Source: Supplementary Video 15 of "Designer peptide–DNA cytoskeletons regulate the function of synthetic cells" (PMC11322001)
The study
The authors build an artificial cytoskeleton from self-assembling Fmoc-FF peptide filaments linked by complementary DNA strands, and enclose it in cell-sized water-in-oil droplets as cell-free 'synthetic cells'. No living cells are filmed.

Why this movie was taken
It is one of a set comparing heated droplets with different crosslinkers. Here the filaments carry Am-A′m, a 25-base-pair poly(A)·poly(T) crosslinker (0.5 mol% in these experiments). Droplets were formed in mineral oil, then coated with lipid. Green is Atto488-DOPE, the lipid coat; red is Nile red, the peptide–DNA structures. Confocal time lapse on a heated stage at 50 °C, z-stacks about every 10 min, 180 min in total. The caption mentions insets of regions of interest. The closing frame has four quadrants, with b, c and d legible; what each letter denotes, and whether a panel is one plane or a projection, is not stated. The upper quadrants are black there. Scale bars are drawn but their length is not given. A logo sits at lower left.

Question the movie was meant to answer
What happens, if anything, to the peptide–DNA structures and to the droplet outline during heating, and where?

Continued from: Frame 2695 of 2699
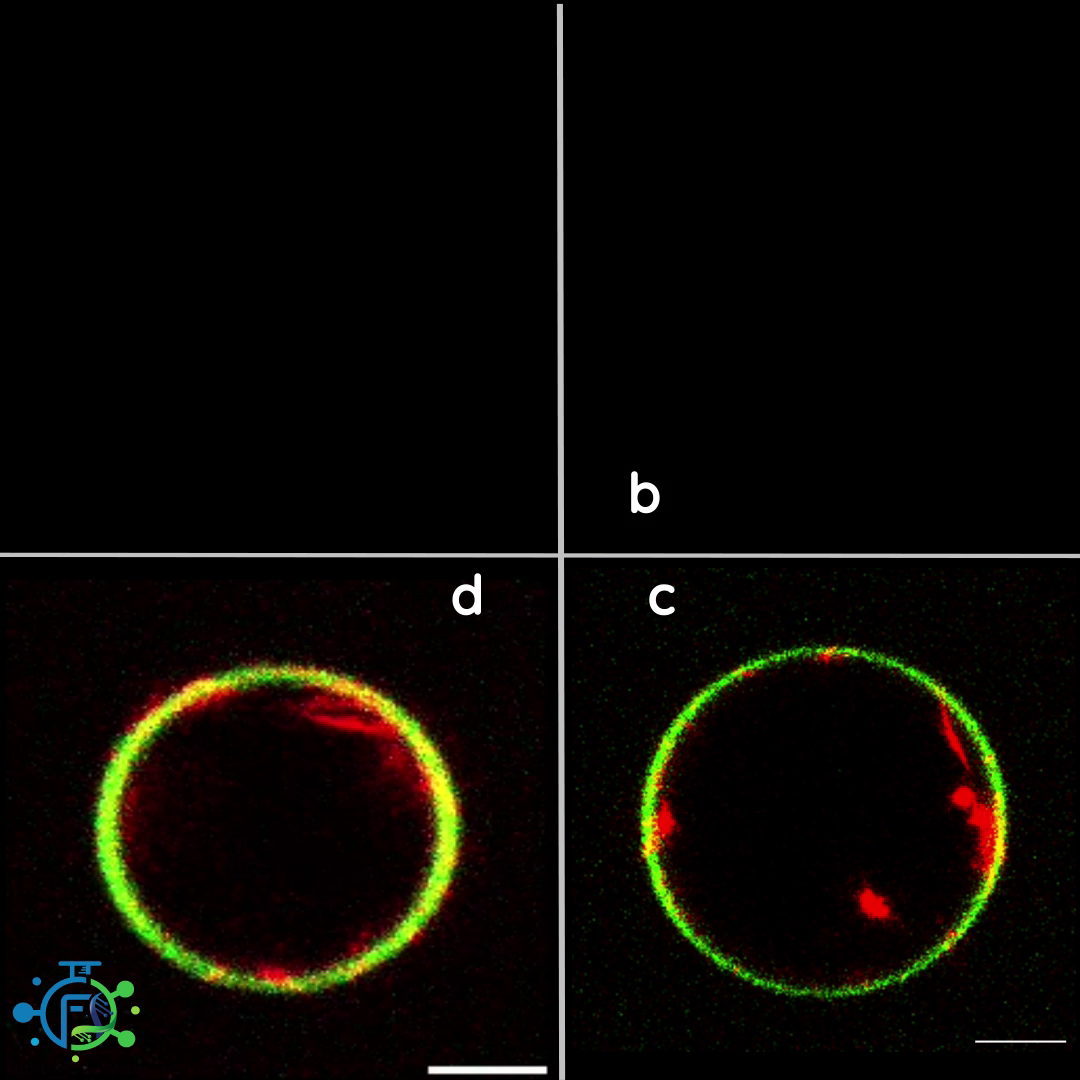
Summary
The synthetic cells are water droplets in oil, holding stiff Fmoc-FF filaments that DNA strands can link. At 00:00 Nile red already shows straight bundles, some crossing the water interior and some along the lipid coat. Over three hours at 50 °C the network rearranges but survives. In droplet c, about 42 µm wide, the central mesh opens, fastest in the first half hour, and a thick bundle moves about 5 µm outward by about 01:30, while a clump near the top barely moves; in b fibres collect toward one side; d changes less. The single-plane sections lose most long interior bundles and end with compact pieces mostly at the coat, though c keeps an interior clump. The projections still show long fibres over the dark centres at the end, so those fibres probably moved or tilted out of the plane and did not dissolve. The large droplets stay round. In companion movies, heated droplets with A′ or with FF alone are drawn into spindles, points and spikes. The paired Am-A′m crosslinker therefore probably keeps stiff fibres pointing many ways, so they cannot gather and push on one spot.

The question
Partly answered. Peptide–DNA structures redistribute, mainly in the central mesh and along the coat, and persist as distinct bundles (overview, frames 291–571; sections, frames 2071–2695). The close-up clock is stuck, but its fibre patterns match the overview stack by stack and run from 00:00 to 03:00. No Nile red haze appears, although this dye would probably miss free DNA or unassembled peptide. Large outlines stay smooth and round. The only outline changes are in the smallest droplets: one in b goes from a length-to-width ratio of about 1.16 to 1.05 while keeping a fine spike, and the lemon-shaped one fills out slightly but keeps a bundle poking out at both ends (frames 291–547; enlarged b, frames 1021–1573). Against the companion movies this is resistance to deformation. There is no unheated Am-A′m control, so movement cannot be assigned to heat or to A·T exchange.

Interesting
First, heat deforms A′ and FF droplets but not these. I am fairly sure of the contrast in the droplets shown, but less sure that crosslinking causes it, since droplet sizes, fibre amounts and water loss may differ. Matched droplet sizes, several crosslinker doses and a stronger GC-containing duplex would test it.

Second, in c and b some fibres move while neighbours hold. c's mesh does not return when the shared focus change reverses, so I am fairly sure of real movement there. Uneven DNA junctions, entanglement, settling or coat contact could all be the cause. Registered stacks, labelled DNA and non-pairing strands would separate these.

Third, the smallest droplet in b rounds by widening while its length stays constant, with a fibre end outside its coat. Pushing through the coat may have relieved the strain, but swelling or a focus change could also widen it. Three-dimensional shape measurements with fibre tracking would tell. Late Nile red on d's coat is equally uncertain: bound fibres, or dye entering the lipid.

